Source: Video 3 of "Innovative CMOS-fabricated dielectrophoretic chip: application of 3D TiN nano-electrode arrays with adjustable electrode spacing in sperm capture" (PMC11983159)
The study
The authors place diluted Landrace boar semen on a chip of tiny electrodes and apply an alternating electric field (dielectrophoresis, DEP) to act on the sperm. They vary voltage, frequency and which electrodes are connected. Inner ("Central") and outer ("Window") electrodes are arranged in squares of about 10 × 10 µm, grouped in 7 × 7 blocks.

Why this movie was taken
It shows the setting with all electrodes on (spacing 3.8 µm), for comparison with other electrode combinations. The title card reads: sperm in DEP water, electrode fully on, 3 MHz, 9 Vpp, playback speed 2X. Single light-microscope view with no fluorescent marker; the chip's repeating pattern is the background. A printed label gives the field state ("Off" in the last frame). Scale bar 10 µm. No clock is printed; capture in the study lasted 30 s.

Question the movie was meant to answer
How do sperm behave over the chip, with the field on or off, when all electrodes are connected?

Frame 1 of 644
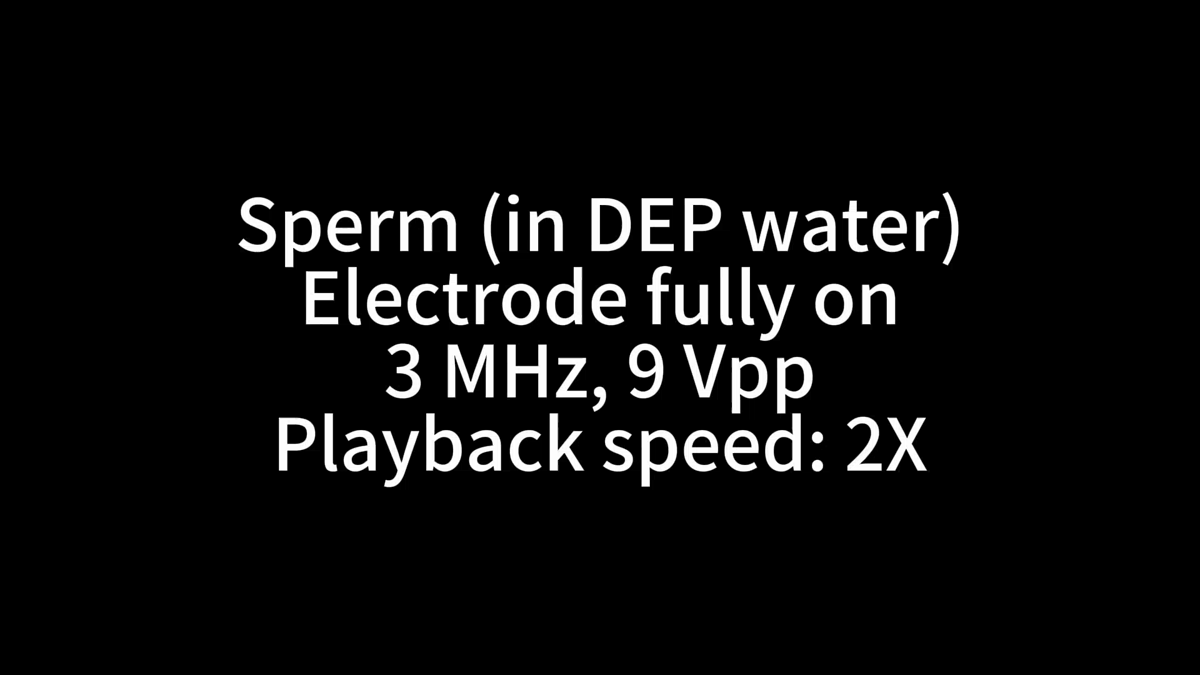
Boar sperm are the living part of this system. Each cell has a flat, paddle-shaped head packed with condensed DNA, about 7–9 µm long and 4 µm wide depending on preparation (PMC6433247), followed by a mitochondria-wrapped midpiece and a long flagellum. Dynein motors, fuelled by ATP, slide the flagellum's microtubules to produce the beat that propels the cell. A head is therefore slightly shorter than one 10 µm electrode square, while the tail can span several.

The alternating field polarises each cell, and where the field is uneven the cell feels a net force. At low frequency the intact plasma membrane insulates the cell. In the megahertz range current increasingly couples through the membrane, so a conductive, ion-rich interior in a poorly conducting medium, as DEP water presumably is, tends to be drawn toward strong field at the electrodes. Such a force must overcome swimming thrust and drag to hold a motile sperm, whereas immotile cells offer only drag and surface adhesion. On an earlier version of the chip the same group scored at most about 39% of sperm as captured, at this frequency and voltage, counting any sperm that moved closer to the electrodes (PMC11473421).

The experiment asks whether sperm are captured with all electrodes connected, at 3 MHz and 9 Vpp. No cells are visible yet: this opening card gives only the conditions and 2X playback, so motility, viability and starting positions remain unknown, and any movement will appear twice as fast as real.

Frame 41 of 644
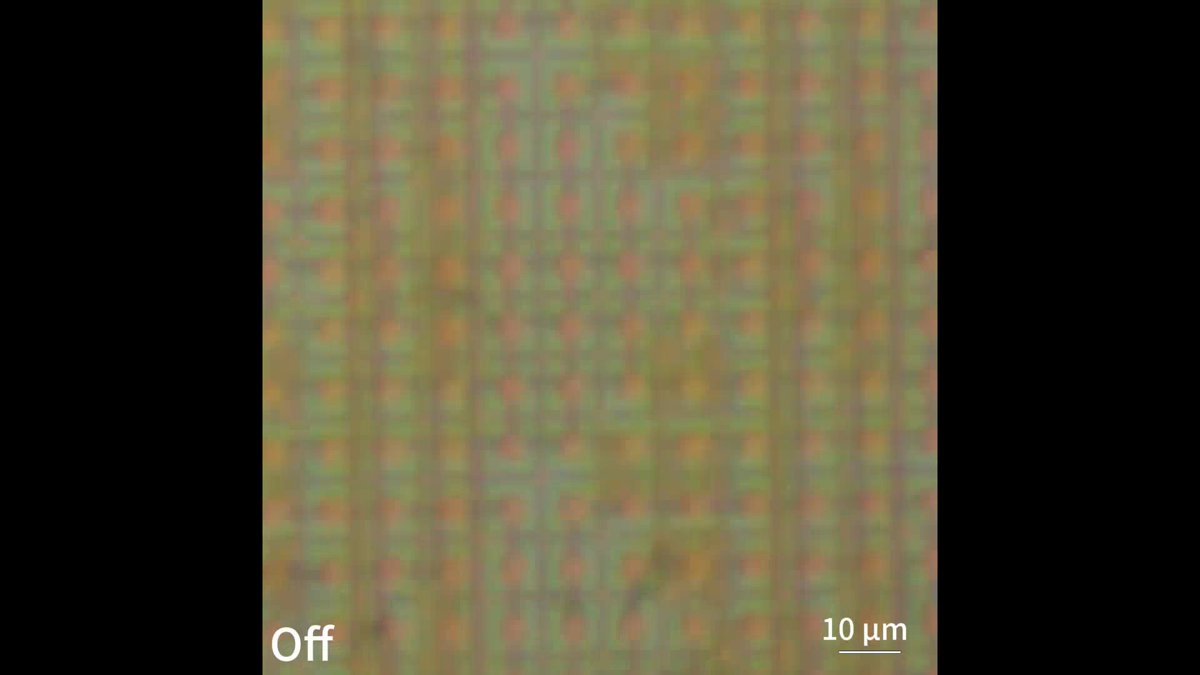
With the field off, no dielectrophoretic force acts on the sperm, so swimming, fluid drift, settling and surface adhesion alone decide where they lie. This is the baseline against which any capture must be judged.

The oblique dark streak among the electrodes in the lower part of the array is the clearest shape, nearly 10 µm long and so near a boar sperm head in length. It could equally be an adhered cell or a mark on the chip, because one view cannot show whether it moves. The weaker smudges near the array's lower edge are as likely to be sperm, lying out of focus above the chip. They show no ordering on the electrodes, and no flagellum is resolved, because unstained cells give little contrast against this pattern.

Boar sperm motility elsewhere depends on bicarbonate, which raises cAMP through soluble adenylyl cyclase, and on suitable osmolarity. The DEP buffer of the group's earlier work was sugar-based, with 236 mM sucrose, 59 mM dextrose and no listed bicarbonate (PMC11473421). If DEP water is similar, osmotic shock should be mild while the beat may lack one normal stimulus, but its composition is not given here.

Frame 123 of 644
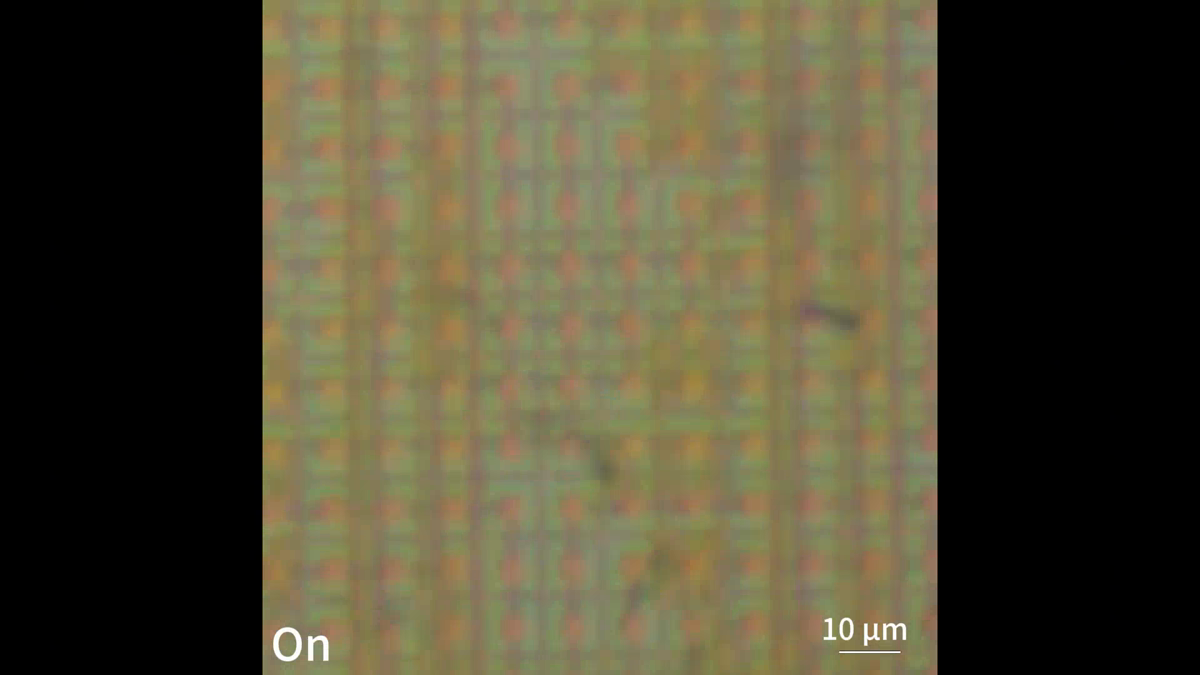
Switching the field on adds a polarisation force, but it has not visibly pinned the sperm yet. Before the switch two motile sperm behave differently. One enters at the side of the array and advances nearly 40 µm toward its middle in about 34 frames. If playback is 30 frames/s at 2X, a frame is 0.067 s and this net speed is roughly 16 µm/s. The other swims up from the lower edge and then turns through a loop about 25 µm across, nearly returning to its start. Boar ejaculates elsewhere average straight-line speeds of about 24–43 µm/s (PMC8301001), so these cells are slow to moderate swimmers.

Their outlines alternate between sharp rods, faint bent shapes and compact spots. A flattened head that rolls and swings on a beating flagellum, moving through a shallow focal plane, explains this without any field. The looping cell is the key control: a sperm can stay in one neighbourhood by circling alone.

After the switch the first sperm still moves inward, but has gained less than a head length or so, while the looping cell heads for the opposite side. Of the two sharp rods just after the switch, only one belongs to a cell still sharp at the end; the other, a third sperm, has gone toward the lower edge. The oblique streak stays put throughout, so it is adhered material or a chip mark, and its immobility is not capture.

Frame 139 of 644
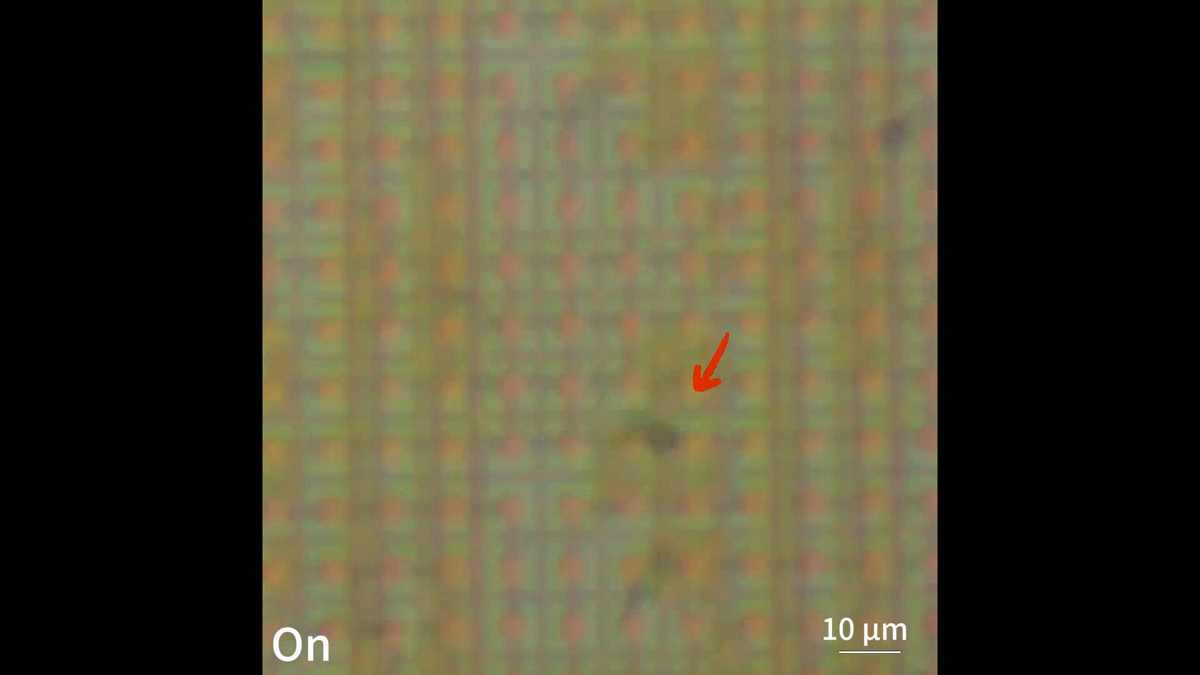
The inward-swimming sperm slows near the electrodes that the authors' arrow marks, about 1.5 s after the field came on if a frame is 0.067 s. It does not vanish but fades to a faint bent outline for a few frames, then returns beside the arrow as a compact dark spot, an oblique rod and a broader body. It is therefore the same cell that entered while the field was off, and it was within about 10 µm of the arrow tip when the arrow appeared.

Its forward gain has fallen from about 1.1 µm per frame before the switch to about 0.7 after it, and it now turns more than it advances. Field attraction could explain the slowing, but a chance turn near the surface could as well. Its outline keeps changing as a rolling, tilting flattened head would.

The looping sperm leaves toward the array's far side over the same frames, so the two cells part company and shared flow is unlikely to govern both. Another dark body far from the arrow also shifts, so movement continues elsewhere.

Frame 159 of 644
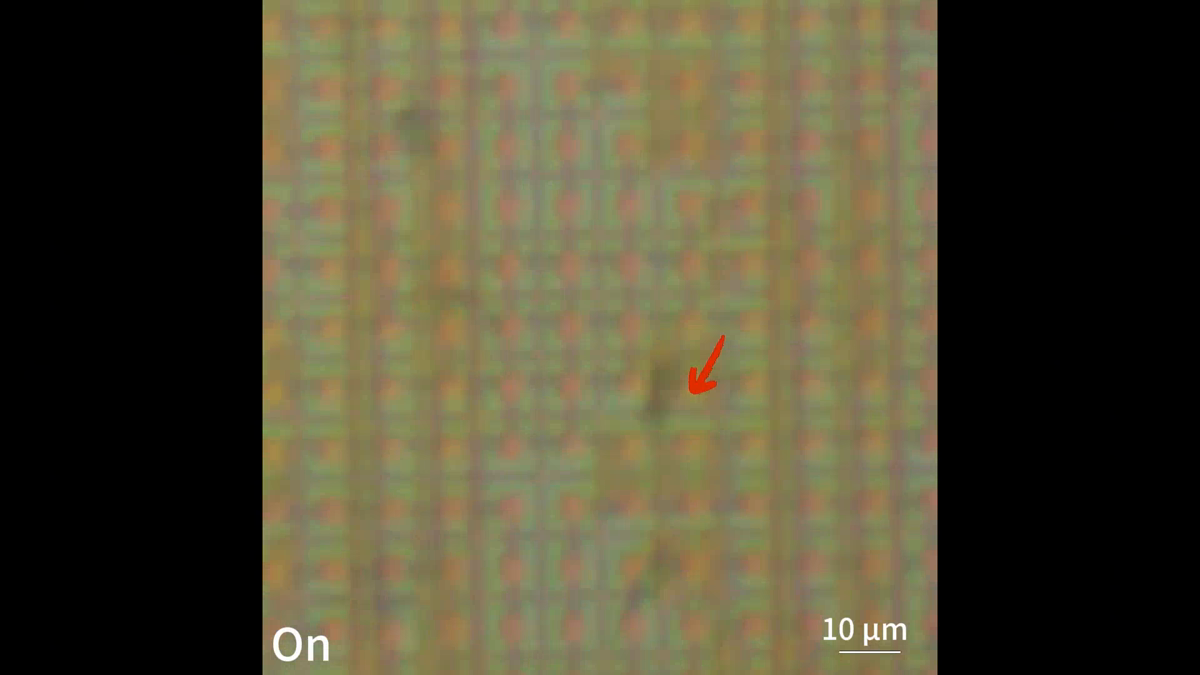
The sperm beside the arrow is now confined but not immobilised. Its centre wanders along almost 40 µm of path yet ends only about 7 µm away, and in most views some part of its body covers the same spot. It passes through an oblique rod, faint bent shapes, a compact head-sized body and sharp rods, often turning by tens of degrees within two frames.

This is the first sign of retention in the field: while crossing the array with the field off, the same cell covered no single spot in more than about half of its views. A second cell far from the arrow moves off and another newly appears on the opposite side of the array, so whatever delays the arrowed sperm is not acting equally on all.

Probably the flagellum still beats while attraction to the electrodes, or adhesion by part of the cell, limits progress. The turning itself looks active, because in the study's dead-sperm movie an arrowed cell sits in the field at one orientation. A sperm circling tightly near the surface could look similar, so field-driven capture is unproven until release is seen when the field goes off.

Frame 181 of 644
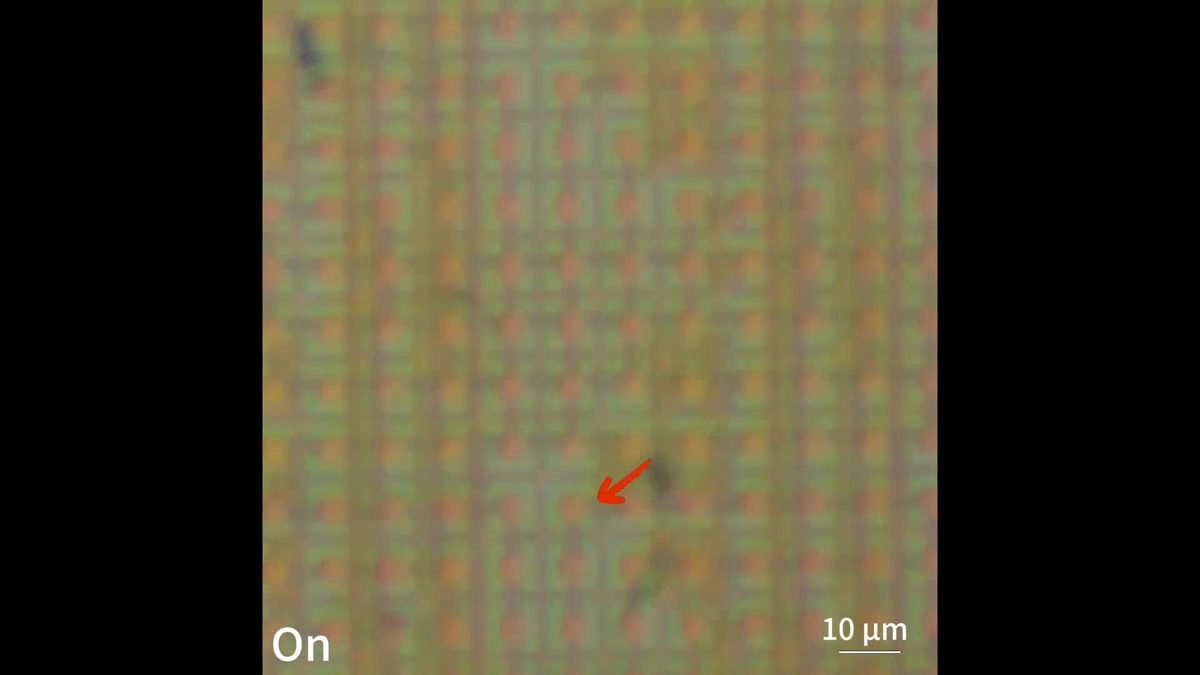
The sperm near the authors' arrow is slowed and loosely held at most, since it shifts across the electrodes with the field on, ending about 14 µm from where it began. Most of the shift comes early. The cell then lingers around the neighbouring electrodes, appearing as a slanted rod, a body tapering at one end, faint patches and a compact dark shape again. It thus seems to move from one holding spot to the next rather than to swim away, and the arrow jumps ahead of it at the end.

A flattened head that rolls and swings on a beating flagellum would look like this, so the cell is probably motile, although no tail is resolved. The taper could be the neck or a tilted head edge.

A second cell, far away and followed with gaps, moves in a different direction while also turning. Uniform flow cannot explain both paths. Individual thrust, perhaps bent by local field forces, fits better. The motionless streak still serves only as a fixed reference.

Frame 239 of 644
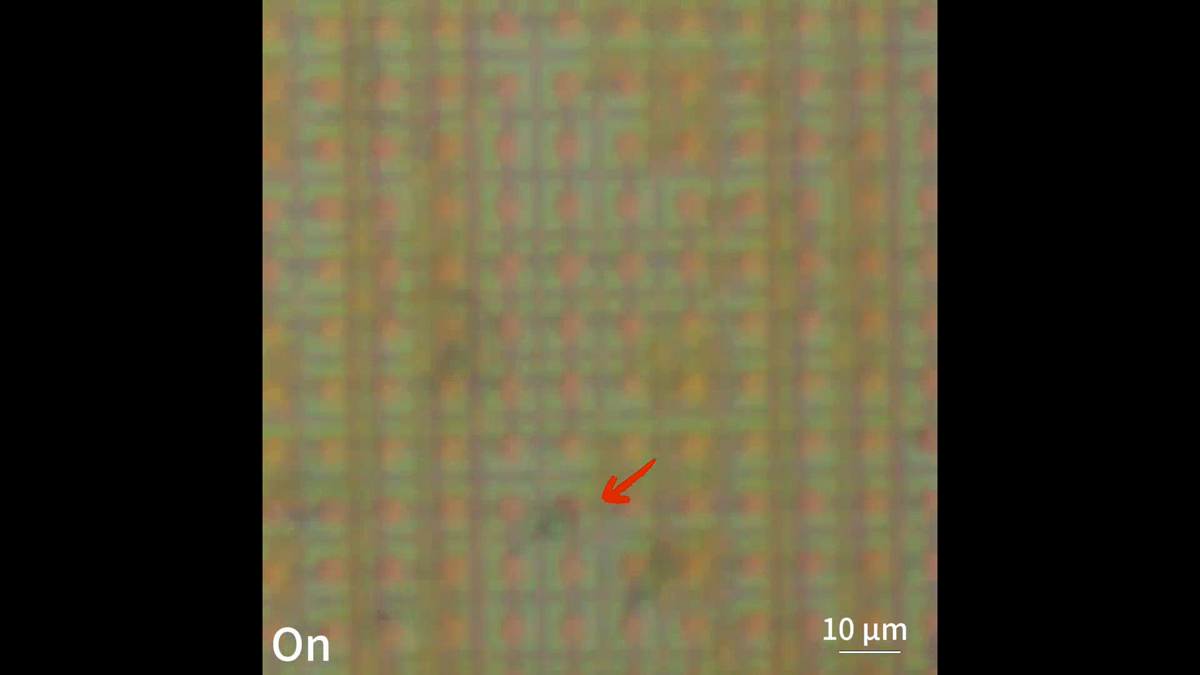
The sperm near the authors' arrow becomes loosely tethered close to one electrode. It first shifts by about 14 µm from its previous holding spot. From then on, in essentially every view, part of its body covers the same spot near the arrow tip, although its centre swings by several micrometres around it. It has not left between views: the faint stages show a bent outline about 15 µm long or more, still reaching the same place.

Its outline runs from broad and pale to sharp dark rods, often with a fainter second segment at an angle, and then to a compact patch. A flattened boar head turning between face-on and edge-on, with bent midpiece showing behind it, would look like this. Flagellar thrust probably swings the cell while field attraction or partial adhesion draws it back. A swimmer circling freely, as one did before the field came on, would not keep crossing a single point.

The distant dark cell disappears. A blurred body, probably a sperm above the focal plane, drifts past the tethered cell and on across the array without stopping, so any retention is selective and the array is not filling with captured sperm.

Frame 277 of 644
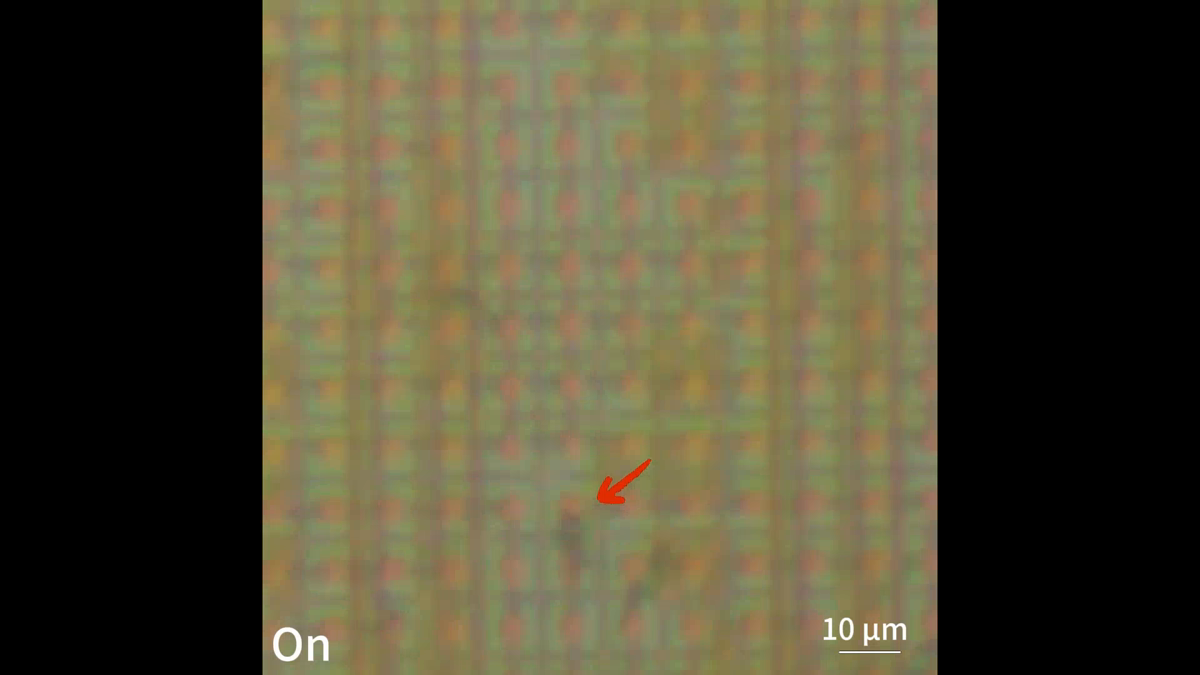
The sperm near the authors' arrow now behaves like a cell pivoting on a tether, which strengthens my loose-tether reading. In every view part of the dark body lies over the same spot by the electrode, while the rest points in changing directions. It first hangs mostly downward or obliquely, sharp and dark, then shortens to a compact shape. Next it fades to a thin streak reaching to the opposite side and ends hanging below the electrode. Along some 75 µm of wandering by its centre, the net shift is only about 7 µm. The cell can be followed continuously, so a series of passing cells is excluded.

Flagellar beating probably drives the swing, with the flattened head rolling and tilting out of focus. The same rapid change of outline was present while this cell swam freely before the field came on, so turning alone is not a field effect; what has changed is the lack of progress. Which end is held remains unclear, since no tail is resolved. Field attraction and surface adhesion would both give this pivoting, and only field-off release could separate them. The blurred body above the focal plane keeps drifting away across the array, so this cell's retention is not shared by all.

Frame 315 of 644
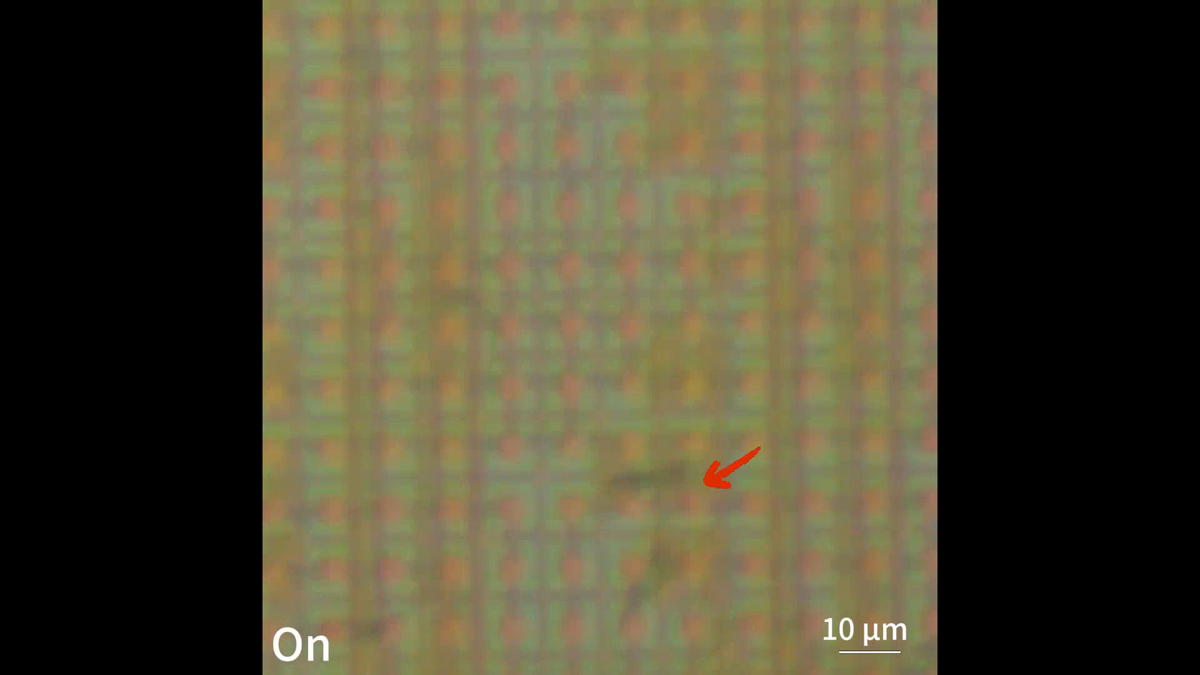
The sperm near the authors' arrow leaves the spot it was pivoting on while the field is still on, so the hold was reversible. It had lasted about 110 frames, or some 7 s if a frame is 0.067 s, which is far longer than any pause seen before the field. For most of this interval the cell keeps swinging about the same anchor: a compact oblique body, a sharp rod lying across the electrode, then a body hanging below it and fading. Next a dark rod lies about a head length away, and finally a paler streak lies on the other side of the electrode row. Its centre is then roughly 14 µm from the old anchor, about one electrode pitch or a little more, and the authors' arrow moves with it.

The last two outlines are about 13–14 µm long, more than a head alone, so part of the midpiece may be showing. Flagellar thrust probably overcame a weak field attraction or broke a partial adhesion. The cell hops to neighbouring electrodes and does not escape across the array. Release with the field on means that later field-off movement alone would not prove dielectrophoretic holding. Other dark bodies appear briefly near the array's edge and vanish, without lasting retention.

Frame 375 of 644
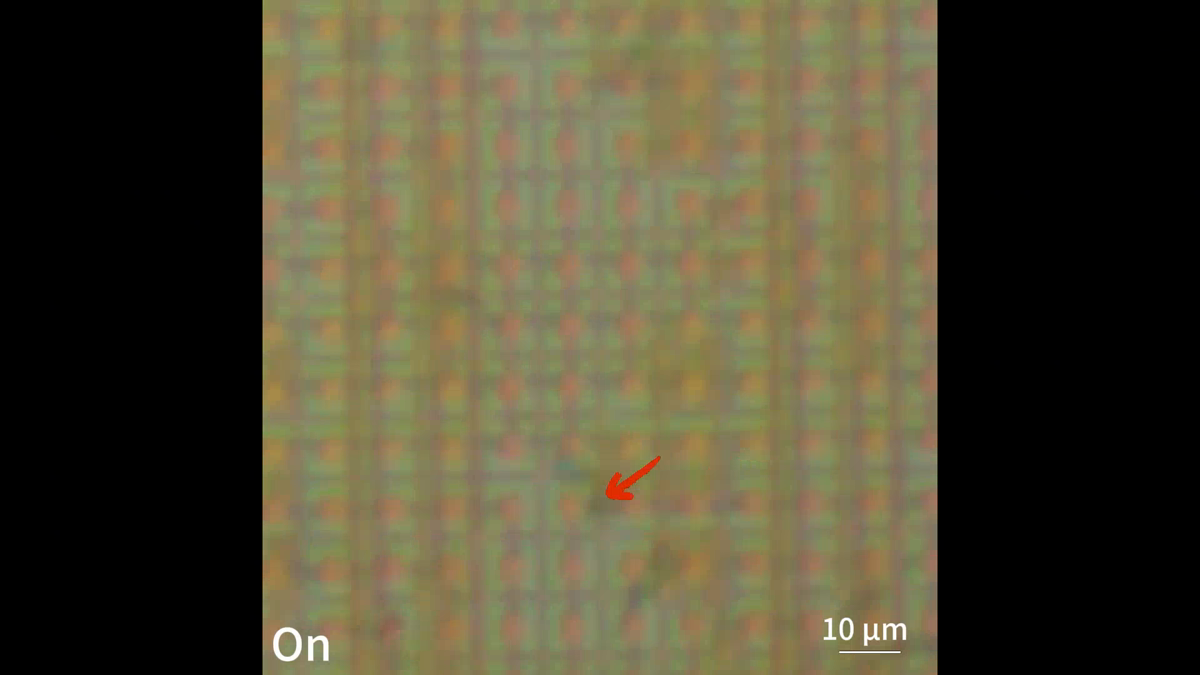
The sperm followed by the authors' arrow stays within the new neighbourhood of electrodes with the field on, turning vigorously but making little progress. For about 40 frames it circles or pivots around the spot it has just reached, changing from faint bent outlines to sharp rods and compact bodies. It then slips sideways by roughly a head length to the next electrodes and is detained again.

Its net shift of about 13 µm over some 4 s, taking 0.067 s per frame, is only a few micrometres per second. The centre of its outline nevertheless covers nearly 130 µm, part of which is the head swinging rather than travel. A weak beat is therefore an unlikely explanation: the cell spends its effort turning. Flagellar beating probably rolls and tilts the flattened head while field attraction or surface contact interrupts its advance. An asymmetric beat that turns the cell tightly could look the same, since no tail is resolved.

The motionless streak stays put, arguing against stage drift, and the blurred body overhead continues its slow, steady drift, so the arrowed sperm is not simply moving with the fluid.

